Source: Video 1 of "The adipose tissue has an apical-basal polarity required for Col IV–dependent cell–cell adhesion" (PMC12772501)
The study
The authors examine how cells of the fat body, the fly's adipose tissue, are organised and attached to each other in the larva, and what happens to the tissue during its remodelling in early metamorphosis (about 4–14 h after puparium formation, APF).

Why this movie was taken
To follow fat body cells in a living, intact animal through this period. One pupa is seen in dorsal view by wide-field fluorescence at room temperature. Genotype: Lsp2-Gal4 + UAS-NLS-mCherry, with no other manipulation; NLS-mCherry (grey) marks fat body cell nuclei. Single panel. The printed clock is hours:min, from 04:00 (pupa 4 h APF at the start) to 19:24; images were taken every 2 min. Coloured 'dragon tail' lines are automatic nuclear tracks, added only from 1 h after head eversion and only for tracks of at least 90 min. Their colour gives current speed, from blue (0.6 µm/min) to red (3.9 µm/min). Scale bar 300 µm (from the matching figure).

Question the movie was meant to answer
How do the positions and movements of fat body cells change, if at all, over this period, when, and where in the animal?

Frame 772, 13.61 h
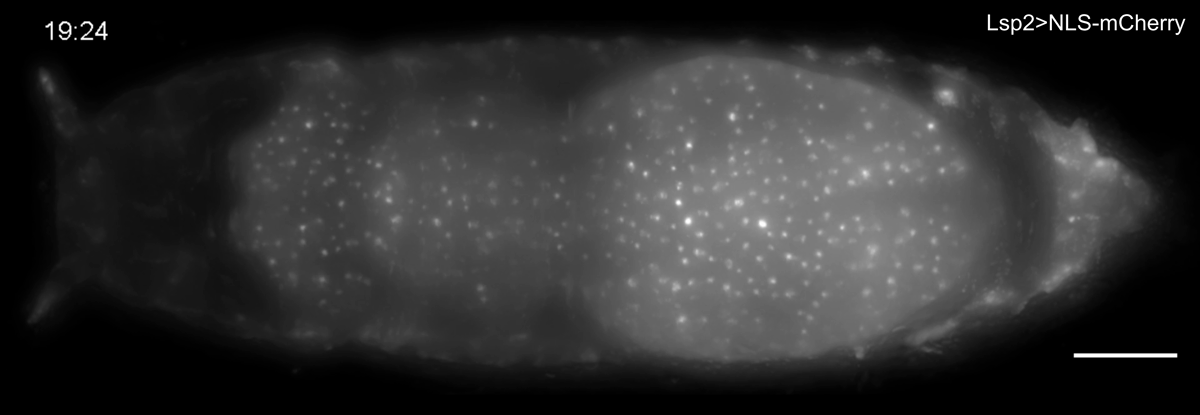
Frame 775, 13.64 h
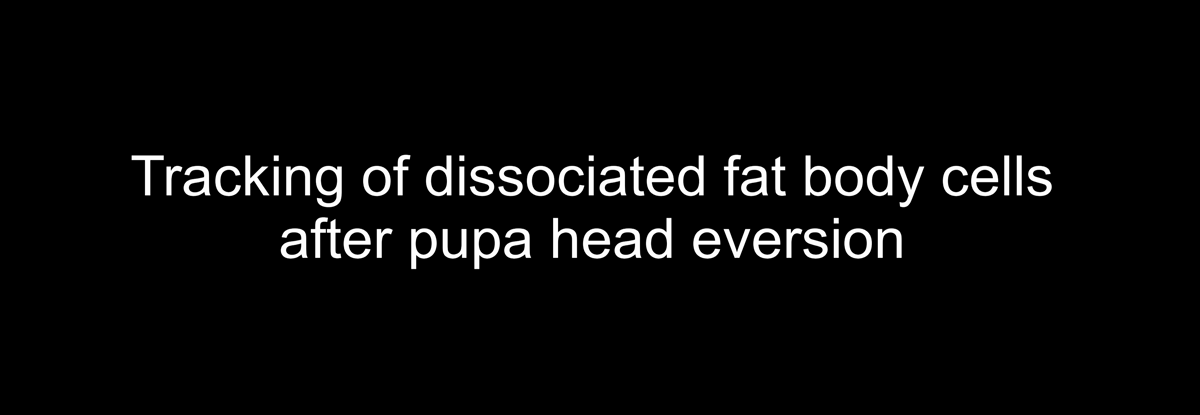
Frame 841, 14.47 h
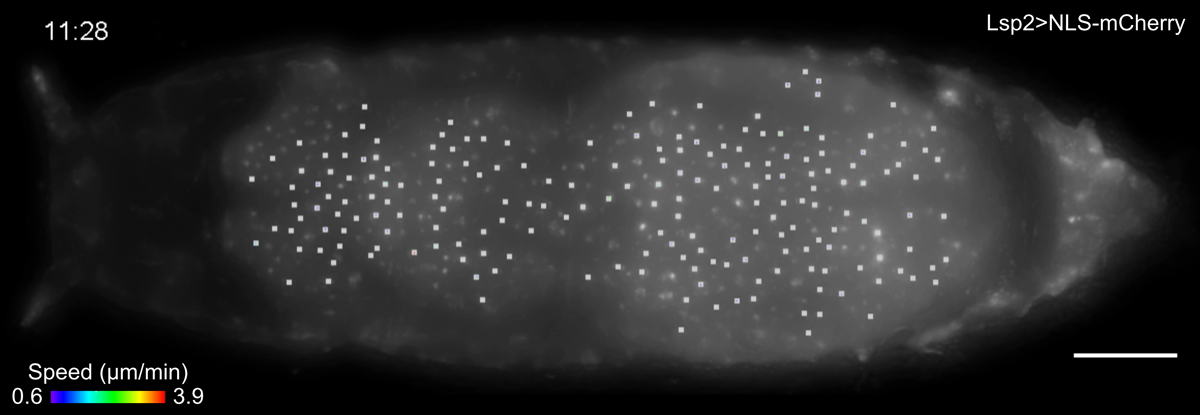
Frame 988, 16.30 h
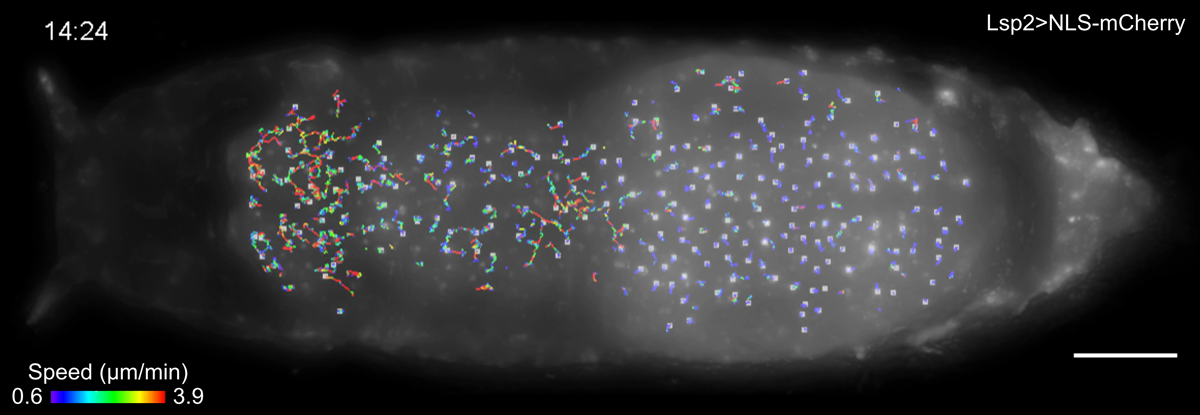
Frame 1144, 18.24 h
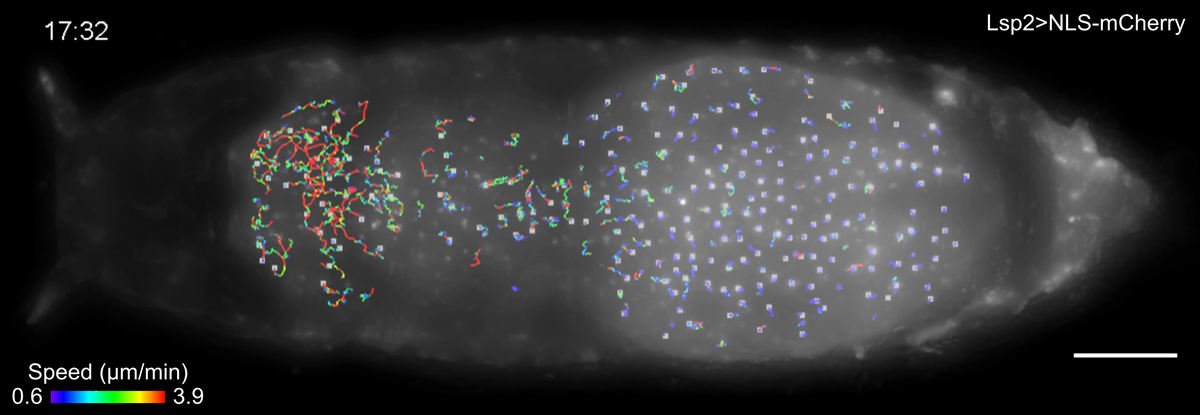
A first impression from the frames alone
Head fat cells speed up over about five hours while abdominal cells stay slow. Tracks in the head start mostly slow, and fast bent paths spread through the head from about 12:30. The notes measured typical displacement in 14 min rising from about 7 to about 24 µm, while the abdomen stays near 6–7 µm. Delivery to the head and acquisition of fast movement are thus separated in time. A passive after-effect of eversion should decay, yet this grows. Inference: a motility programme matures and is either expressed or permitted differently by region. Myosin-dependent swimming, faster in head and thorax, is known at 16 h APF, but the ramp and its regional timing are what this movie adds.

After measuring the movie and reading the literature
Head fat cells speed up; belly cells don't
In one filmed fly pupa, fat cells carried into the head start slow and move about three times farther per quarter hour some four hours later, while visible fat cells in the back of the belly stay slow; the paper already plots the speed-up for head and thorax together, but not the belly.

No test of cause was possible: the movie has no myosin block, no beads, no depth and no second animal. What follows is a description of one pupa.

When the head everts, fat cells reach it within half an hour: none at 10:00, some at 10:06, populated by 10:28. In the next hour, movement is small and partly shared between neighbours in every region.

Head cells then begin to travel. Displacement in 14.4 min rises from 7.0 µm at 11:30 to 24.2 µm at 16:00 and levels off. Counted another way, 4 of 55 head tracks moved more than 15 µm at the start and 55 of 71 at 16:00-17:00. In the thorax it was 4 of 99 and 57 of 102; in the abdomen 4 of 163 and 5 of 182. The result survives three link distances, a tracker-free measure, and an artificially dimmed abdomen, and the authors' colours agree. One selection went against it: keeping only long tracks erased the ramp, because such tracks favour slow nuclei and specks.

Does this mean a motility programme matures? In the head, neighbours barely share direction in the fast phase, which suits individual swimming. In the thorax and abdomen they still do at close range (0.24 and 0.29 against shuffled 0.01 and 0.04), so contact or local flow contributes there. Of the long head tracks, 33 of 51 speed up, a modest majority; the thorax is not significant. Published myosin dependence at 16 h APF makes active swimming the likeliest account, by inference. Intrinsic timing and local permission cannot be separated, although surface spacing does not explain the regional gap.

The main point is already in the source: a gradual increase in speed that plateaus 7 h after head eversion, from 357 tracks in 6 pupae, corrected by eye. The slower abdomen is published at 16 h APF. Neither the plot nor the passages I read give the abdomen over these hours.

What is left is small: the flat abdomen beside the ramp, and an onset that comes first at the front of the head (12.0-12.5 h) and about an hour later in the thorax (13.0-13.5 h), with no clean wave inside the thorax. Plotting the three regions separately in the authors' six pupae, and filming beyond 19:24, would show whether the abdomen is late or simply slow.

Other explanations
(a) Mislinked tracks, about 3%: for, the head value depends on gate (17.7-25.8 µm). Against, it rises at every gate, the tracker-free measure agrees, and the authors corrected tracks by eye. 
(b) Dim nuclei, about 2%: against, head spot contrast is steady at 10-12 and a degraded abdomen stays slow. 
(c) Growing haemolymph flow or stirring, about 15% as main cause: for, no beads, thorax neighbours correlated. Against, head neighbours nearly independent. 
(d) Lingering eversion effect, about 2%: it explains the first, shared motion, which fades before the ramp. 
(e) Crowding or attachment as the reason the abdomen differs, about 40%: against surface crowding, nearest-neighbour spacing is similar (head 37-41, abdomen 41-44 µm), and in the head the most closely spaced cells are no slower (22.4, 21.4, 20.2 µm by spacing tertile; abdomen 4.9, 5.2, 5.4). For, shared direction persists in the abdomen; depth packing and attachment are unseen. 
(f) Slow head cells replaced by fast arrivals: partly possible; only 33 of 51 long tracks speed up.

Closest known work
PMC12772501 (source, opened in part): same ramp and plateau, head and thorax pooled, 6 pupae; left over: abdominal time course and head apart from thorax. 
PMC12148041 (Andrieu 2025, passages opened): 16 h APF speeds head 3.2, thorax 3.0, abdomen 2.3 µm/min, myosin-dependent, neighbours moving independently; same regional order at one stage, smaller gap than here, and different measures. 
PMC6113741 (Franz 2018, passages opened): myosin-driven swimming, dorsal abdominal cells motile at 16-18 h APF, and myosin block prevents translocation into the head; this last point sits uneasily with the rapid bulk delivery seen at 10:00-10:28. No time course in the passages read. 
Left as new: only the flat abdomen beside the ramp and a partial front-first onset, in one pupa.

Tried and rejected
Keeping only tracks of at least 25 steps removed the ramp: head medians at 14.4 min fell to 1.9-10.3 µm after 14 h. I attribute this to selection of motionless specks (27 static tracks) and slow nuclei, but it is a measurement against the reading and shows long-track selection matters. A check's regional medians include the static specks; checks exclude them. 
My first claim that neighbours move independently holds only for the head. A strict front-to-back wave is rejected, since x=535 px precedes 385-485 px. The frontmost bin also dips back to 13 µm at 13:00. Simple surface density is rejected as cause of the regional gap. 
Case registration: about 2 px shift mostly early; the anterior result (14-17 px) is implausible and was ignored. Literature searches found no closer time course.

